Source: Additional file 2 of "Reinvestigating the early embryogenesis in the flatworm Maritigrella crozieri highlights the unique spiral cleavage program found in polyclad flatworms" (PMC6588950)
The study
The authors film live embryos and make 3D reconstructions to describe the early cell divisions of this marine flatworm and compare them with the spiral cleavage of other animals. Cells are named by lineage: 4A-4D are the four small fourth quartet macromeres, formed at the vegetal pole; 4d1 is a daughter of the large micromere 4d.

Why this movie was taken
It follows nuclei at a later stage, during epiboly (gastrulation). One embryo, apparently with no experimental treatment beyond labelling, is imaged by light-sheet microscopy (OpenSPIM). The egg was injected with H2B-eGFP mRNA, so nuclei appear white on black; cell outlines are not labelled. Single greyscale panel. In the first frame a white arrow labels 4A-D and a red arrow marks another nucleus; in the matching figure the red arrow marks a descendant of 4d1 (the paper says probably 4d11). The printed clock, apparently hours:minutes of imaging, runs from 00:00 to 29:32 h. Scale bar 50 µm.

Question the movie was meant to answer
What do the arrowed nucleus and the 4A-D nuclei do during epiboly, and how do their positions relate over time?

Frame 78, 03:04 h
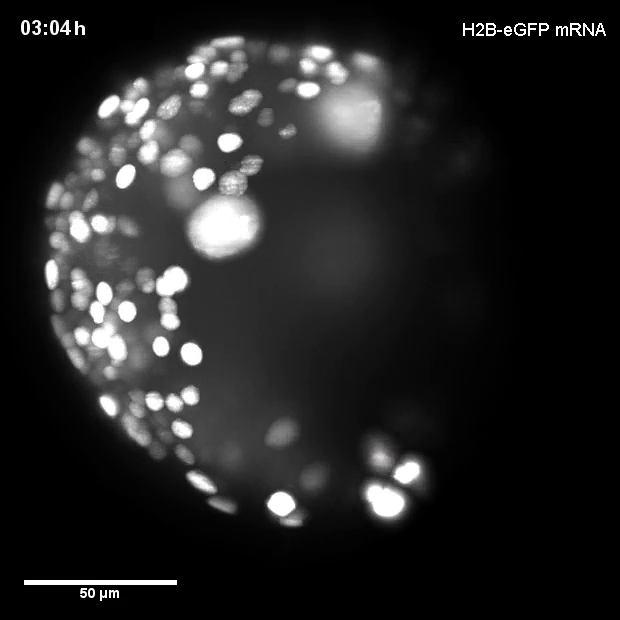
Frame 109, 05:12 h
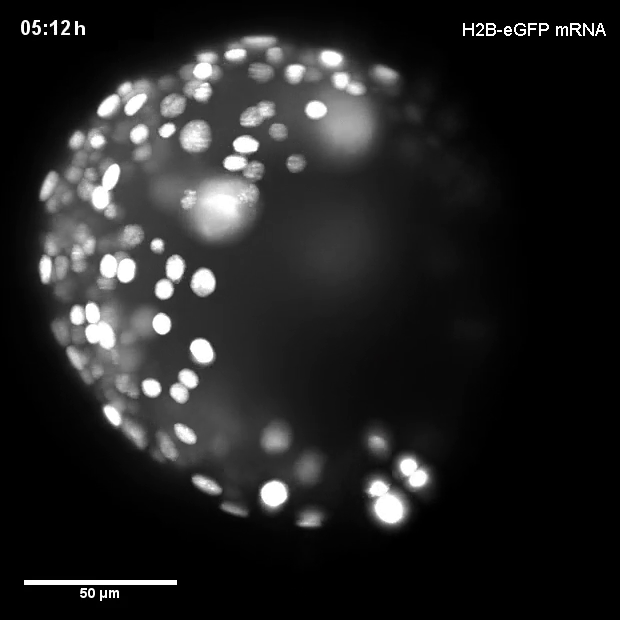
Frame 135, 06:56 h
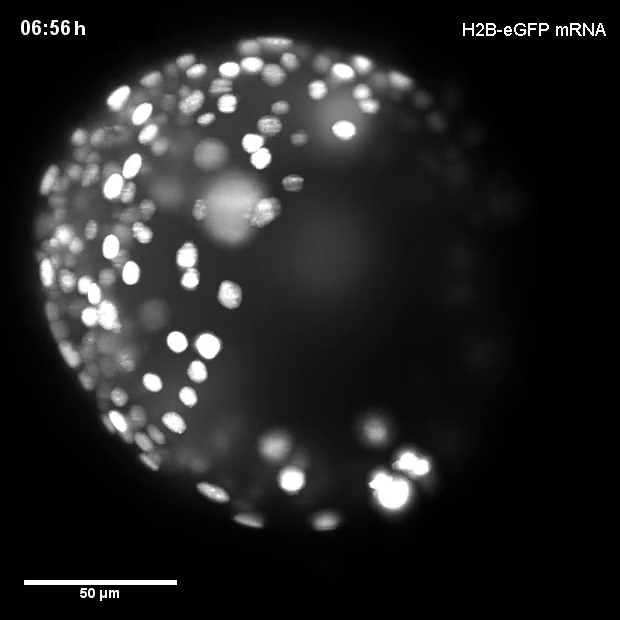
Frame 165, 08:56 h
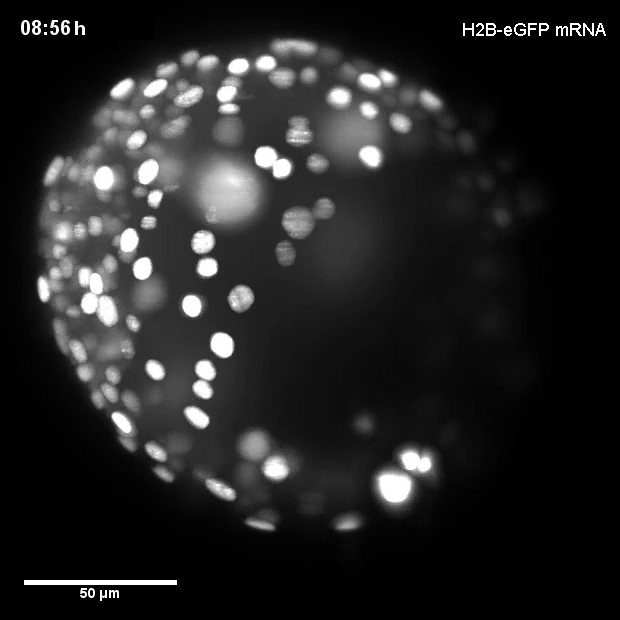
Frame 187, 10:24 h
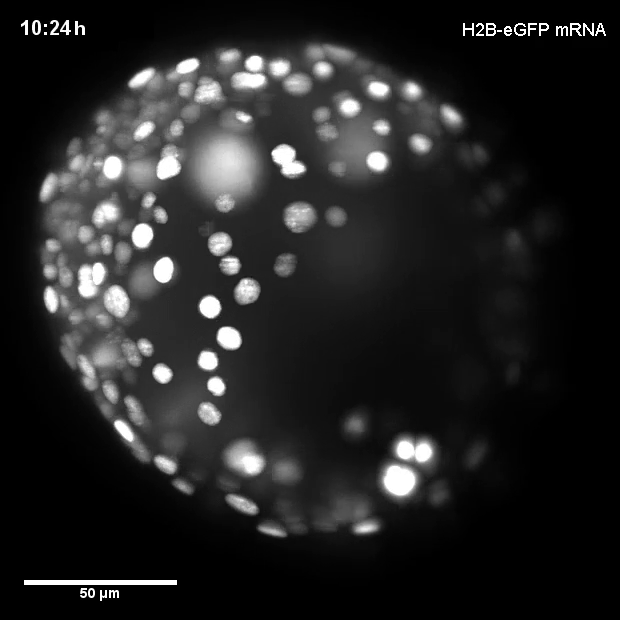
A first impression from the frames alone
Two deep cells leave the vegetal region in succession along a similar route, opposite to epiboly. Following the bright vegetal daughter of the 01:08 division through the contact sheets, its nucleus moves almost continuously along the vegetal flank toward the animal side. It covers very roughly 60 µm in projection between about 01:36 and 19:16. A textured nucleus stays near the pole until about 18:44, then takes a similar path from about 20:08 to 26:00, roughly 30-35 µm, and ends touching a former chain cell. The notes use 'bright inner nucleus' throughout, but the late track (after about 22:32) seems to be this second cell. Surface cells on this flank often move vegetally over the same hours, so a deep stream running against the sheet is plausible. Both could be internal 4d-derived or other mesendodermal cells migrating in turn. Lineage and active motility are guesses, and whole-embryo rotation carries this flank the same way for part of the time.

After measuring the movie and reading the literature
Inner flatworm cell moves against spreading skin
In one filmed flatworm embryo, a nucleus born near the bottom pole travels up the flank while the skin sheet beside it spreads downward or barely moves; a second nucleus makes a similar late move, but it starts in the skin's edge row rather than deep inside.

Depth, lineage, protrusions and repeatability could not be tested: the movie is one flat view of one embryo, and none of the three other movies reaches epiboly.

During epiboly the ectoderm of a polyclad spreads from the animal pole over yolky cells. The first reader proposed that two deep cells move the other way in succession. One such movement is well supported; the other is real only at its end and begins elsewhere.

The first nucleus is born in a clear anaphase beside the nucleus the authors call a 4d1 descendant. It sinks slightly, then from about 7-9 h climbs the flank: about 60 µm net by 19.1 h. Between 5 and 11 h it turns 13 degrees animalward while the rim turns 12 degrees vegetally. The decisive window is 14.3-19.1 h: it moves 33 µm, and none of 17 tracked neighbours goes as far in that direction. A rigid 3D rotation fitted to 73 nuclei misses it by 91 px at any depth, worse than all 73. The same test at 11.1-14.3 h did not separate it from general flow (41 of 77 nuclei deviate as much), so the claim rests on the later window and on the rim comparison. 4A-D hardly turn.

Its blurred sister lies against it by frame 165, and a similar nucleus is beside it at 324-436. They cannot be resolved for about two hours between, so a travelling pair is likely, not shown.

The textured nucleus begins as a flat nucleus in the marginal ectoderm row and moves vegetally like its row neighbours until about 11 h, though more vegetally than 16 of 17 nuclei around it overall. Until 19 h it cannot be told apart from its surroundings. Then it departs: at 22.5-25.8 h it moves 22 µm, and none of 28 neighbours and none of 105 fit residuals match it. That counts against my first idea that it only rolled into view. It may leave the sheet and move inward, or slide within it; its rounding outline (aspect 2.5 to 1.4) fits either.

Figure 7p shows four 4d1 granddaughters in a vegetal row resembling the row here, so a 4d1 origin of the first nucleus is plausible but inferred. The paper follows only the arrowed nucleus and calls the fate of 4d1 unclear. Live Platynereis 4d sublineages drift animalward and Crepidula 4d bands extend that way beneath the micromere cap. This is a new case of a known kind. Active migration and passive carriage remain equally open.

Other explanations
1. Rotation or drift explains B. For: the near side turns animalward after 12 h; at 200-263 B is within the spread of rigid residuals (41 of 77 as large). Against: at 263-335 no depth fits (91 px off, 0 of 73 as large) and 4A-D hardly turns. 0.05 as sole cause; contributes part.
2. Swap between B and its sister at 187-266. For: overlap. Against: B stays the brighter, sharper one frame to frame. 0.1; both are daughters of the same division.
3. B carried passively by yolk cells or return flow. For: large 4a-c nuclei also move animalward by eye. Against: 4A-D and the arrowed nucleus do not follow; the latter goes to the vegetal surface at 337-349. 0.4, untested.
4. T is an ectodermal nucleus throughout, turned face-on. For: row origin, co-movement to about 11 h, shape change. Against: 0 of 28 neighbours and 0 of 105 fit residuals match its late move. 0.45 (lowered from my first draft).
5. T leaves the marginal row and moves inward. For: late independent move, rounding, contact with a chain nucleus. Against: no depth. 0.4.
6. T was deep from the start, as first reported. For: it sits slightly inside the outermost outline. Against: flat outline and row co-movement. 0.15.

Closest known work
PMC5764573 (Platynereis 4d, live imaging; passages read): nearest. 3ml and 4ml sublineages of 4d 'drifted toward the animal pole' and left the imaged volume; putative germ cells move vegetally and turn internal with epiboly. Same: live 4d progeny moving animalward. Differs: annelid, lineage known, no surface-relative measurement in the passages read.
PMC3724503 (Crepidula 4d, passages read): 4d band tips lie deep to the micromere cap and extend towards the animal pole; active or passive left open. Snail.
PMC3379954 (flatworm review, passages read): polyclad 4d forms bilateral mesodermal bands and endoderm; its vegetal daughter is called endoderm only. No live tracks.
PMC6588950 (source, read in passages): same embryo, another nucleus.
PMC2876153 (M. crozieri embryology, passages): epiboly, no internal movement. PMC4929743 (passages): nothing on this. PMC4124852: search only, not opened.
Left as new: a measured track of one probable 4d1-derived nucleus in a polyclad against its own ectoderm.

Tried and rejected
Strict nearest-neighbour linking lost almost all tracks; replaced by jitter-predicted linking. Animal-most and top rim correlations were ignored as unreliable. My first-draft reading that T merely rolled into view was weakened by the rigid-fit test and is no longer the clear favourite. The rigid fit assumes the linked nuclei lie on the near hemisphere and that the surface is rigid; neither is strictly true. 'Two deep cells in succession by the same route' is rejected on starting place, not on late movement.

